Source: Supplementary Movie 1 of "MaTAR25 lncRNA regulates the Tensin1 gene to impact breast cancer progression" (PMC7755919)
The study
The authors delete the start region of the MaTAR25 gene by CRISPR/Cas9 in 4T1 cells, an aggressive mouse triple-negative mammary carcinoma line, and compare knockout clones with control clones (Renilla luciferase guide RNA) for growth, migration and invasion.

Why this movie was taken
It is one of two movies from the live-cell tracking migration assay. Its description names only "4T1 cells", so it is probably the control, but the supplementary text is garbled and this is not certain. Cells were plated sparsely in six-well plates, left 12 h, then imaged at 37 °C and 5% CO2 every 5 min for 8 h. Single panel, grey transmitted-light view, no fluorescent marker described. The coloured dots are probably positions from the CellTracker software, one colour per tracked cell; they are already spread out in the first frame, so they need not mark current positions. Plain grey bands at top and bottom are outside the image. No clock; scale bar 50 µm.

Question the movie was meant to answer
How, and how far, do individual 4T1 cells move over several hours in culture?

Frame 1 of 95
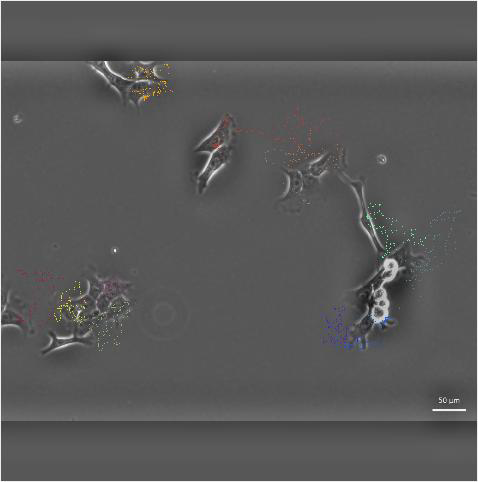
These 4T1 mouse mammary carcinoma cells have settled on plastic for about 12 h and are already attached, spread and polarised, so the assay can ask how far each one crawls when there is open surface around it. In crawling carcinoma cells generally, Rac- and Arp2/3-driven actin assembly pushes out a thin lamella, integrin adhesions grip the substrate, and actomyosin contraction pulls the rear forward; cell-cell adhesions can restrain or coordinate this cycle. None of those molecules is labelled here, so the only readouts are cell shape and position.

Despite sparse plating, most cells sit in small contacting groups, fitting 4T1's partly epithelial character. Shapes vary widely: two spindle-like cells lie side by side, a nearby pair spreads a broad, faint lamella into free space, and a very long, narrow cell stretches between that pair and the cluster below, probably under tension between distant adhesions. On that lower cluster, several rounded, strongly refractile cells have little substrate contact; they could be mitotic, loosely attached or dying, and one frame cannot decide.

The scattered tracking dots probably compile positions from the whole recording, so they are not yet evidence of movement. Whether this is the control or a MaTAR25 knockout is also not certain.

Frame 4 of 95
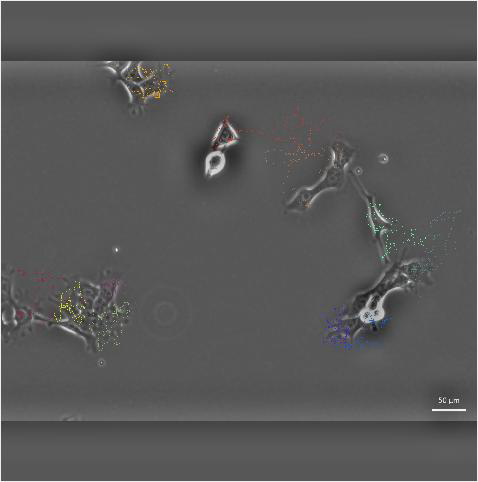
Within about 15 minutes these cells rebuild their shapes, so adhesion and contraction are turning over much faster than the hours-long migration being measured. The clearest case is the isolated pair: the lower cell was still flat with several processes, then drew up into a bright, rounded body within one 5-minute interval, while its partner shortened into a compact triangle. Losing adhesions under cortical actomyosin tension would do this. It may be mitotic rounding, but a transient contraction is equally possible until the cell divides or respreads.

On the lower cluster the opposite happens: the upper refractile body elongates and then apparently flattens, leaving a bright group at the other end. That argues against death for this one and fits respreading, perhaps after division, though no division was seen.

The lamella-bearing pair withdraws its broad sheet and stretches into a dumbbell. The long bridging cell keeps a thin arm toward that pair but spreads sideways at mid-length, probably a new protrusion. In the left group, a spindle cell swings against its neighbours, joining two groups.

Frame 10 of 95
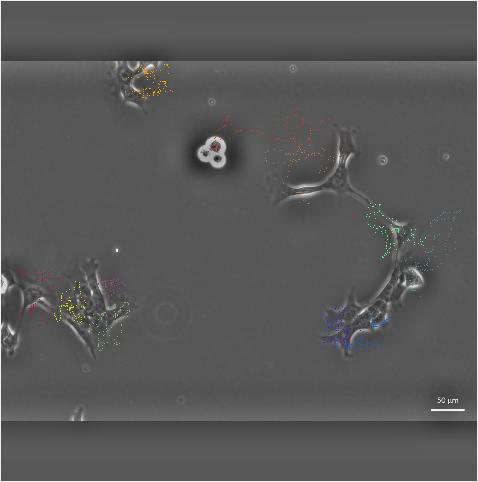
The isolated pair is proliferating rather than migrating: its lower cell, already rounded at the last note, splits into two smaller, bright daughters about 25 minutes later. This settles the earlier ambiguity in favour of mitotic rounding. In dividing animal cells generally, adhesions are disassembled and cortical tension rises before an actomyosin ring cleaves the cell; here the split appears within one 5-minute interval. The upper partner has also become spherical, probably entering mitosis slightly later, perhaps because the two are recent sisters, but it has not divided.

In the lower cluster, the refractile pair flattens onto its neighbours over about 30 minutes, consistent with daughters re-forming adhesions, while a cell at the opposite end has just drawn up and brightened.

The bridging cell shifts its body roughly 30 µm sideways and joins the cluster while its thin arm stays anchored to the dumbbell pair, which narrows into taut, concave-edged arms. Cell-cell attachment probably converts this crawling into pulling within a connected chain.

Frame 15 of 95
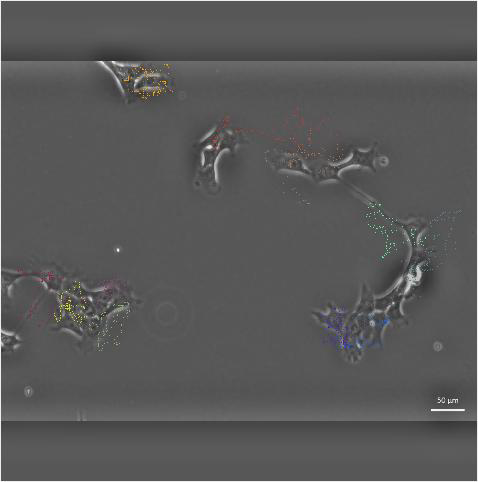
The isolated pair completes a second, staggered division: its upper cell, spherical at the last note, splits within one 5-minute interval, making four daughters and confirming the suspected mitosis. Near-synchrony still fits recent sisters, though their origin was not seen. The daughters then leave mitotic rounding one after another. One flattens first, and within about 20 minutes of the second split the group is a low, elongated cluster with short protrusions, as expected when cortical tension falls and integrin adhesions re-form. They stay in contact, so they have respread but not yet dispersed.

The cell that drew up in the lower cluster was also mitotic: it stays round, becomes two-lobed, then begins to elongate. Cells at the cluster's far end push out several new protrusions.

The dumbbell pair retracts its upper arm and straightens, while the bridging cell's body moves another 20–25 µm away yet keeps its thin tether. Its displacement probably combines crawling with pulling by neighbours. In the left group, the upright spindle cell folds into its neighbours, so its motility compacts the group.

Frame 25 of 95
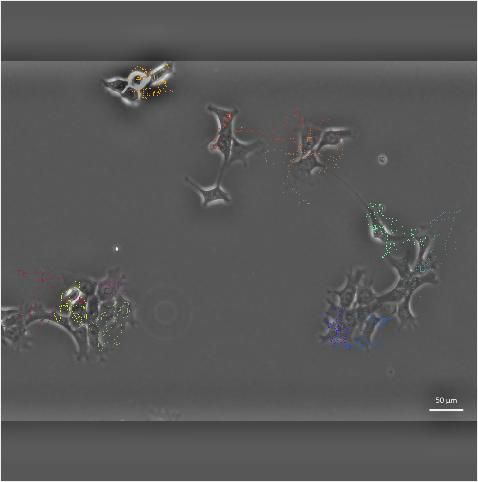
The newly divided cells are now scattering: within about 50 minutes of flattening, the four-cell family turns from a low cluster into a branched chain. The lower daughter crawls off roughly 25 µm, mostly in one early burst, then slows as a star-shaped cell on a thin strand, while an upper relative spreads a broad front in the opposite direction. Sparsely plated 4T1 cells are known to form long membrane tethers when one cell pulls away while its E-cadherin contact holds, and these limit departure from the cluster (PMC5862898). The strand is probably such a tether, although a lingering cytokinetic bridge is possible.

The bridging cell reverses direction, returning about 50 µm toward the dumbbell pair within half an hour while its own tether thins to a hairline. The pair itself shortens and respreads. Net distance therefore understates the path travelled.

In the lower cluster, the bright cells flatten and the group broadens. In the left group, one cell loses its side process, rounds up, then partly respreads without a clear division, so contraction and mitosis both remain possible. A cell in the upper spindle group has just rounded, perhaps entering mitosis.

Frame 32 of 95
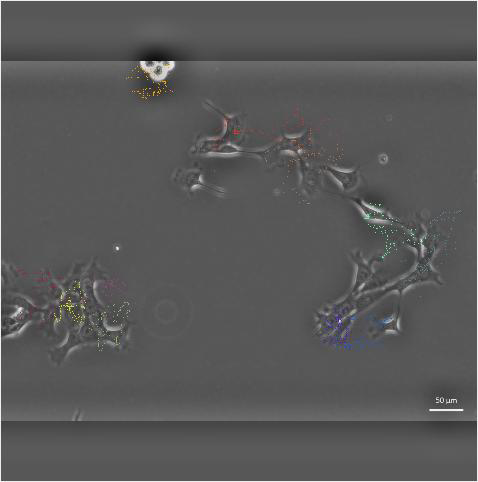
The lower daughter of the four-cell family frees itself and becomes a polarised migrating cell. Its strand to its relatives gives way within the first 20 minutes, it narrows into a spindle, then spreads a lamella at one end and gathers its body there, roughly 40 µm on, trailing a thin tail. Release probably let one protrusion dominate, with slow rear detachment leaving the tail.

Elsewhere contact is regained. Another family member stretches a long process to the former dumbbell pair, while a cell from that pair crawls about 60 µm toward the bridging cell, whose hairline tether gives way to a thicker link. The result is an almost continuous, taut chain reaching the lower cluster, which is itself drawn into narrow strands.

The upper spindle group contracts into bright, rounded lobes, partly out of view; division could contribute, but simultaneous loss of spreading suggests shared contraction or weak adhesion. In the left group, the rounded cell flattens without visible division, favouring transient contraction, and neighbours extend new protrusions.

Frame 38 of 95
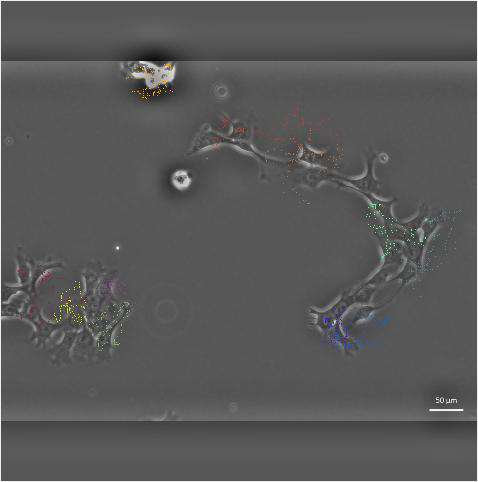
The freed daughter of the four-cell family stops migrating. Its lamella shrinks, its tail disappears, and within about 10 minutes it becomes a refractile sphere that stays almost in place. If I have followed the lineage correctly, it was born only about two hours ago. A new mitosis is therefore unlikely, despite the resemblance to earlier mitotic rounding. Contraction outweighing adhesion is more probable, with injury or early death still possible; respreading or blebbing would help separate these.

The connected cells instead consolidate. Near the bridging cell, the lower cluster's free arm meets the chain, turning thin strands into a broader band with smooth, concave edges, consistent with shared tension across cell-cell contacts. The small outlying cell there briefly rounds, then elongates alongside its neighbours.

In the left group, cells pull apart around a widening, arc-edged gap while the lower margin extends outward. The upper group begins respreading at one edge, favouring reversible contraction, though some of its cells remain bright and rounded.

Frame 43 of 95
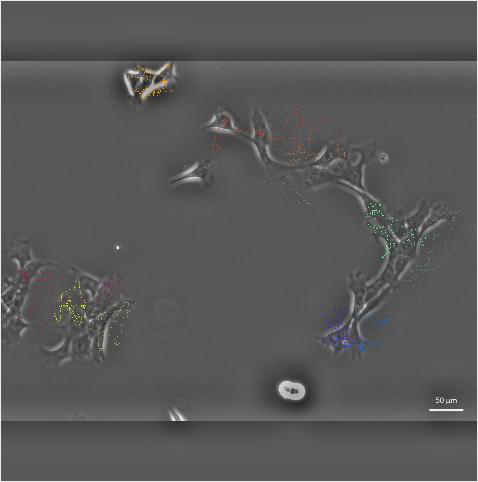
The rounded daughter of the four-cell family recovers, so its rounding was a reversible loss of spreading, not death or a second mitosis. It starts flattening within 5 minutes, elongates undivided into a spindle, then opens a lamella at the end facing its relatives and narrows the other into a tail. Adhesion and directed protrusion have probably regained the upper hand over cortical tension. The upper group likewise flattens from bright lobes into angular, spread cells, supporting reversible contraction there.

Two other members of the family are leaving it by a different route, along the chain. One, the cell that earlier sent out the long process, keeps its link to the mid-chain cells; a sister just above it has moved roughly 25 µm in this interval and draws into an upright spindle. The end cell stays behind as a compact triangle on a thinning link. The family therefore splits without either pair breaking every contact.

Mid-chain cells gather and spread near the bridging cell. The lower cluster's parallel strands close into one band whose far end fans out, as if anchoring it. The left group's gap keeps widening, so tension is redistributing cells within contacts.

A bright oval cell appears in the open space within one interval, too abruptly for crawling, and probably drifted in from suspension.

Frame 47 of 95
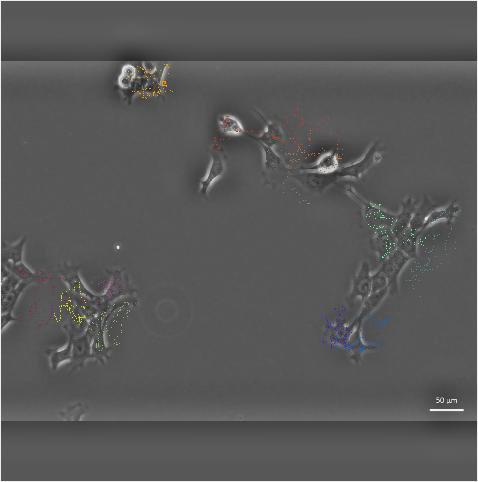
Cell division has resumed in the upper group while the freed daughter migrates back toward its relatives. One upper cell rounds up within 5 minutes, becomes nearly spherical, then appears as two joined lobes about 20 minutes on, as expected of cytokinesis. I put that group's rounding down to reversible contraction, but at least this later episode looks mitotic.

The freed daughter advances about 25 µm. Its lamella widens and swings toward the chain's end cell, and the tail then retracts, so front reorientation precedes rear release. That end cell draws into a bright oval on a stalk. If it is one of the recent daughters, contraction is likelier than mitosis.

Mid-chain, another cell brightens and rounds while its neighbour stretches sideways, and the band to the lower cluster thins to a blunt process that may have detached. Redistributed tension probably strains such contacts. The left group's halves now hang together by a thin strand.

The bright oval cell vanished within one interval, supporting a floating cell.

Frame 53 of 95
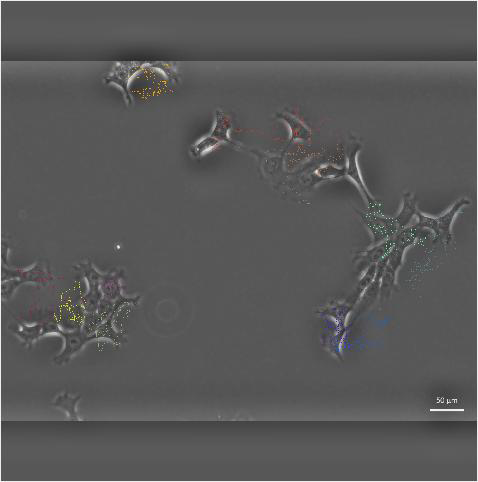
The mid-chain cell divides without leaving its neighbours, so its rounding was mitotic. It becomes a sphere, splits into two lobes within one 5-minute interval, and its daughters flatten within about another 10 minutes. That is faster than in the isolated family. In HeLa cells, mitosis weakens adhesion to matrix but strengthens it to adjacent cells (PMC10104879), so neighbours might retain and guide the daughters here, though natural variation could explain it. The upper group's two lobes also respread, supporting completed cytokinesis.

The four-cell family now divides into stayers and leavers. The freed daughter shortens, draws in its tail and rejoins the end cell within about 20 minutes, so its excursion becomes a loop with little net displacement. The sister that was an upright spindle instead advances about 30 µm more and sits as a crescent above the mid-chain cells, beside another flat relative. The end cell flattens undivided, favouring contraction, and keeps a thin tether to them.

The link to the lower cluster had probably broken: the cluster's blunt process thins and withdraws, while the dividing cell's neighbour fans out and sends a new arm there. Cell contacts are therefore replaceable, restoring the chain. In the left group, the thin strand apparently parts, while cells along the lower margin extend around the gap.

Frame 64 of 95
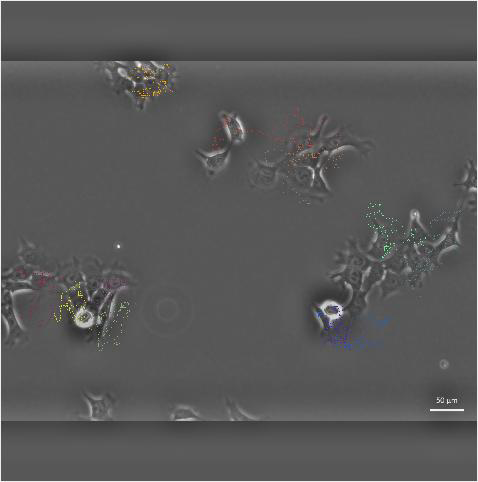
The chain breaks into separate islands, so cell contacts alone no longer hold it together. Its two links fail at nearly the same time: the end pair's thin tether is lost after about 35–40 minutes, just as the arm toward the lower cluster, taut until then, thins, lets go and withdraws. Both sides then gather in. The mid-chain cells and the migrating sister above them spread as one broad, flat island, while the lower cluster's parallel strands widen into a sheet with small gaps. Losing outside tension probably lets protrusion and local adhesion reshape each island.

One end-pair cell, probably the freed daughter, draws up over about 15–20 minutes and has respread some 15 minutes later, undivided, so its loss of spreading is recurrent. Rounding at the lower cluster's far end has instead persisted for about 20 minutes, favouring mitosis; a left-group cell rounded more recently and remains ambiguous. Neither has divided.

The lower cluster's long upright process first lengthens, then recoils about 50 µm within one 5-minute interval, leaving a bright bulb at its tip, consistent with adhesion failure under contraction. In the left group, the lower-left extension has retracted, opening the gap outward.

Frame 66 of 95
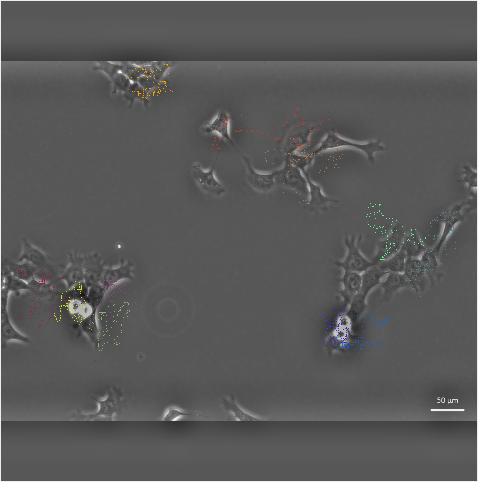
Two more cells complete mitosis, which settles both ambiguous roundings. The refractile cell at the lower cluster's far end becomes two joined daughters within one 5-minute interval, and the pair then swings round beneath its neighbours, still bright and loosely spread. The left group's rounded cell splits one interval later. Both divide while still beside their groups, so proliferation continues alongside migration and will add cells to the tracked population.

The end pair separates. Its lower cell rounds up and then flattens undivided within 10 minutes, ending about 25 µm farther from its partner, which suggests that contraction helped break the contact. The upper cell meanwhile sends a thin process toward the mid-chain island, whose nearest cell extends an arm to meet it; they nearly or just touch.

That island quickly loses its broad, flat form, drawing into taut arms with a forked tip at the free end, probably new protrusions pulling against retained contacts. In the lower cluster, the bulb-tipped process finishes withdrawing, and an outer neighbour stretches into a spindle.

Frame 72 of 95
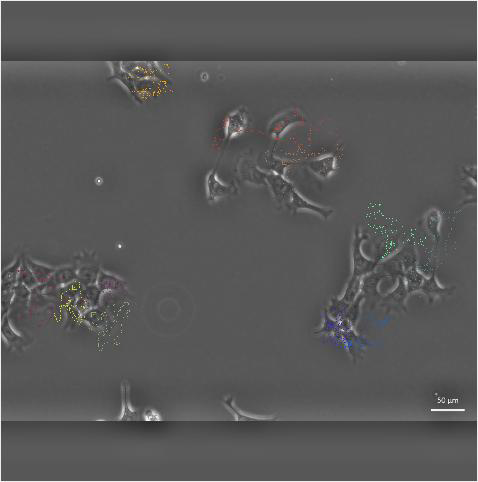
Both newly divided pairs re-adhere while still within their groups. The lower cluster's daughters flatten within about 15–20 minutes and push out short protrusions, and the left group's pair follows by about 30 minutes, so spreading after mitosis again takes only tens of minutes.

The mid-chain island abandons its forked front. That cell pulls in the long arm, becomes a compact wedge within about 20 minutes, then recoils toward its neighbours on a stretched link. The sister that migrated in from the four-cell family also gives up ground: it swings out of the island, curls into a crescent on a thin stalk and ends nearly 50 µm back toward its origin. The opposite arm lengthens toward the lower cluster without reaching it. Retained contacts under contraction probably outcompete the failed protrusion and hold the migrating sister on a leash.

The end pair's upper cell has also withdrawn its process from the island, so any contact was brief. A taut strand now joins it to its former partner, so their separation was either incomplete or has been reversed.

In the lower cluster, an outer cell draws into a teardrop on a long tail, and rounded gaps open between neighbours, consistent with contraction straining contacts.

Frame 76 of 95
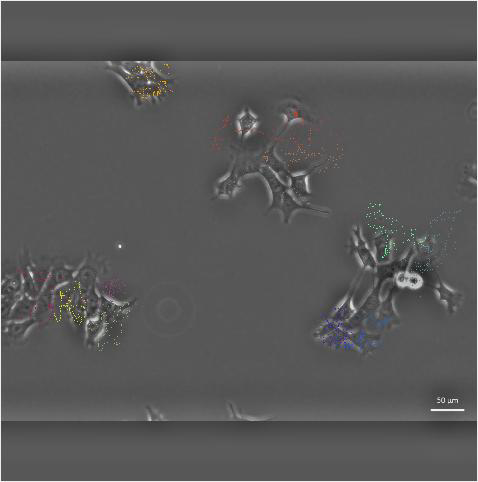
Another cell in the lower cluster appears to divide while still embedded among its neighbours. It brightens and draws up at the edge of a gap, is nearly round after about 15 minutes, and becomes two joined lobes within the next interval, as expected of cytokinesis. Visible rounding is shorter than in the first family, perhaps because contacts held the cell flat longer; respreading of both lobes would confirm division. The outermost neighbour is meanwhile left on a thin or broken link, so rounding may have strained that contact.

Other cells re-aggregate. The teardrop cell is drawn back about 40 µm as its tail shortens, then flattens onto the cluster, consistent with contraction along a retained attachment. The mid-chain wedge likewise returns to its neighbours, while a broad lamella from the island joins the end pair's lower cell. That cell's link to its upper partner is apparently lost, so contacts are again exchanged. The arm toward the lower cluster thins as pointed protrusions form beside it, without contact.

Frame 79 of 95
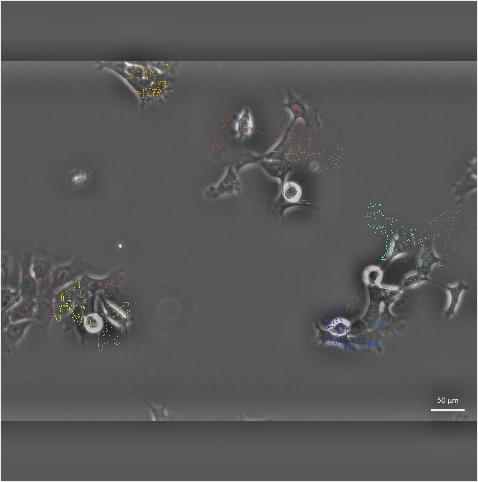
The lower cluster's two-lobed cell has completed division: its lobes draw apart on a narrow neck within 5 minutes, then flatten into the cluster by 15 minutes. A thin strand still ties the outermost neighbour to these daughters, so that link was strained rather than broken.

Four other cells now lose their spreading almost together: one in the mid-chain island, one in the left group and two in the lower cluster. The lower cluster's lower cell draws up within one interval, leaving fine fibres where strands joined it to the upper cell, which becomes spherical about 10 minutes later. Losing that connection may have released tension and helped the upper cell contract. The other two round over 10–15 minutes. Mitotic entry is plausible for all four, but none has divided, and recent daughters or transient contraction cannot be excluded.

The mid-chain cells keep their contacts while narrowing into taut arms. A bright oval cell appears abruptly in open space, again probably floating.

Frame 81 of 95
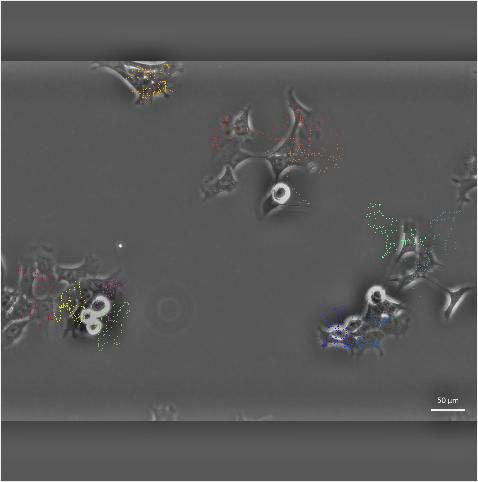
Two of the four rounded cells now appear to have been mitotic. The left group's sphere is replaced by two smaller joined lobes, as expected of cytokinesis. A third, larger sphere beside them is probably its bright, elongated neighbour drawing up. In the lower cluster, the lower cell gives way to two adjoining bright, oval bodies that are already flattening. They are probably daughters, though respreading beside a neighbour could look similar. The other two cells remain round and undivided, with mitosis still likelier for the mid-chain cell because it holds its shape.

The lower cluster meanwhile tears in two. Its taut upper link parts, and the side carrying the rounded cell recoils about 30 µm and compacts. Across the new gap, a narrow, retracted cell spreads a broad lamella away from the break. Rounding probably weakened a contact already under tension, and release let each side reshape independently.

The end pair's upper cell flattens undivided, so its brightening was contraction. The abruptly arrived oval cell has gone, supporting a floating cell.

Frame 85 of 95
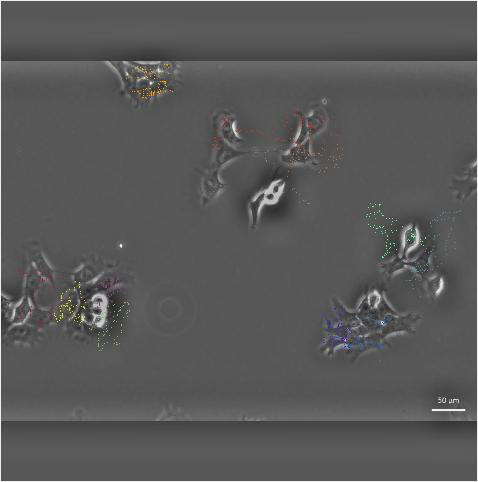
The rounded mid-chain cell divides, confirming mitosis: it becomes two joined lobes within about 10 minutes, and the pair starts elongating over the next 10. Its link to the cells above meanwhile thins to a hairline as those cells draw up and compact, probably because cortical tension and contracting neighbours pull on a weakened contact.

The lower cluster's rounded cell shrinks to a small, bright oval and settles into its neighbours. No clear split is visible, so contraction remains possible. The other bright bodies there flatten completely, and the group spreads into a broad sheet with new pointed arms. I called the upper link broken, but a fine strand still spanned the gap briefly; only now is it gone.

Beyond that gap, the outermost cell recoils about 35 µm, mostly in the last 10 minutes, consistent with contraction along its retained tether. The lamella-bearing cell narrows and brightens, so its spreading was brief. In the left group, three joined lobes remain, but their parentage is unclear.

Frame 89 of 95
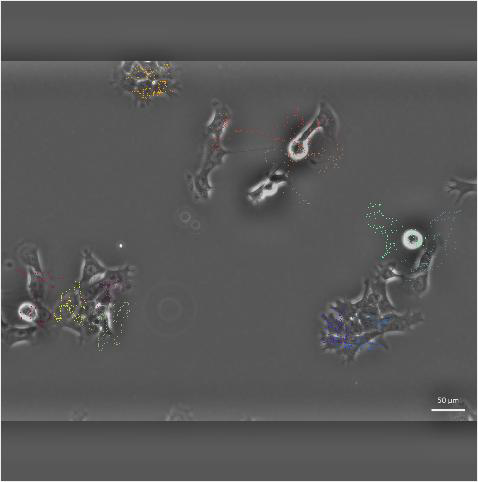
The torn lower cluster is re-forming its connection. Its previously rounded cell flattens without a visible split within 10 minutes, favouring contraction over mitosis, and the cluster extends a broad, concave-edged process that meets the far side of the break within 15–20 minutes. Protrusion and renewed contact thus repair what tension opened, while the recoiled outermost cell respreads against its neighbours.

The cell whose lamella collapsed beyond the break is now a refractile sphere, so that collapse was probably the start of mitotic rounding, although it has not divided. A left-group cell rounds just as completely, while the three joined lobes flatten, supporting cytokinesis for at least two of them.

In the mid-chain group, the cell above the new daughters draws into a sphere on a stalk within one interval, and could be contracting or entering mitosis. The daughters then pull in their long tail, also within one interval, consistent with sudden adhesion release. The end pair spreads into a continuous column, keeping a hairline tether toward the mid-chain cells.

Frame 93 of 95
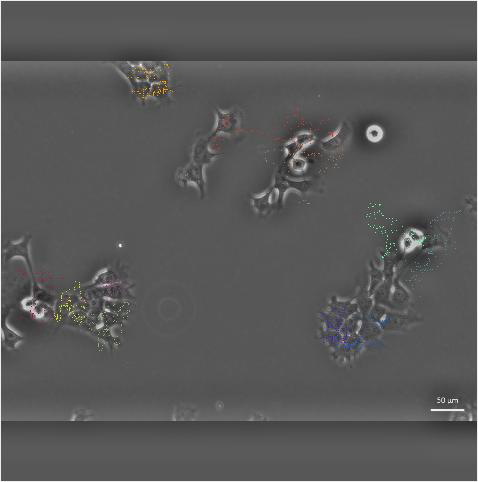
Two suspected mitoses now end in division, almost together. The sphere beyond the lower cluster's break and the left group's sphere each become two joined lobes within one 5-minute interval, so the earlier lamella collapse was part of mitotic rounding. The left daughters are already turning angular about 15 minutes later, while the other pair stays bright and compact. The stalked mid-chain cell also probably divides: a second rounded lobe appears beside the first, which then elongates along the stalk while its partner stays round. This unequal outcome leaves overlap with a neighbour possible.

The mid-chain daughters below spread with concave-edged arms, reaching toward the cells above, as adhesion apparently regains the upper hand. The end pair's hairline tether disappears, isolating that column. The lower cluster's repaired connection thickens into a multicellular column, and a far-side cell is apparently drawn into it, so the new contact holds and probably carries tension. The bright sphere appearing abruptly in open space is probably floating.

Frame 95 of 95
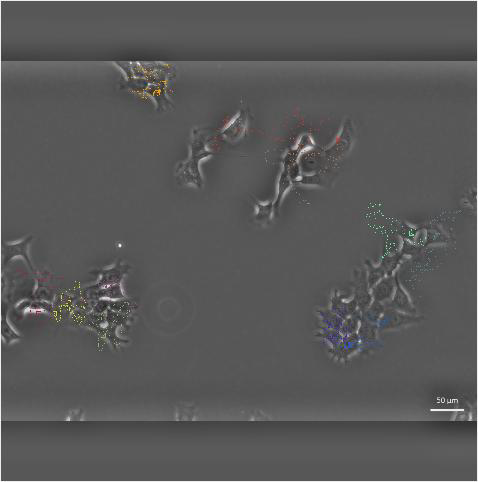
The newest daughters leave mitotic rounding almost together, so the recording ends with most visible cells re-adhering rather than dividing. The bright pair beyond the lower cluster's former break loses its rounded shape within 5 minutes and is angular by 10, joining the column to the far-side cell. The left group's daughters flatten into a concave-edged band, suggesting tension across renewed contacts. The stalked mid-chain cell's lobes also flatten, which supports division, although overlap with a neighbour remains possible. A broad, thin sheet now spreads beside them, while the lower mid-chain cells narrow into a taut, forked arm. The bright sphere disappears within one interval, again fitting a floating cell.

The sister that left the four-cell family now lies beyond the mid-chain cells, about 170 µm from where its mother started and farther than any other cell I could follow. It got there in stages, mostly along other cells, with one long retreat. Most 4T1 cells instead made short excursions, reversals and contact-limited shifts, interrupted by division, and the freed daughter's solitary trip ended where it began. Path length therefore exceeds net displacement; without a confirmed genotype for this movie or its companion, this says nothing about MaTAR25's effect.

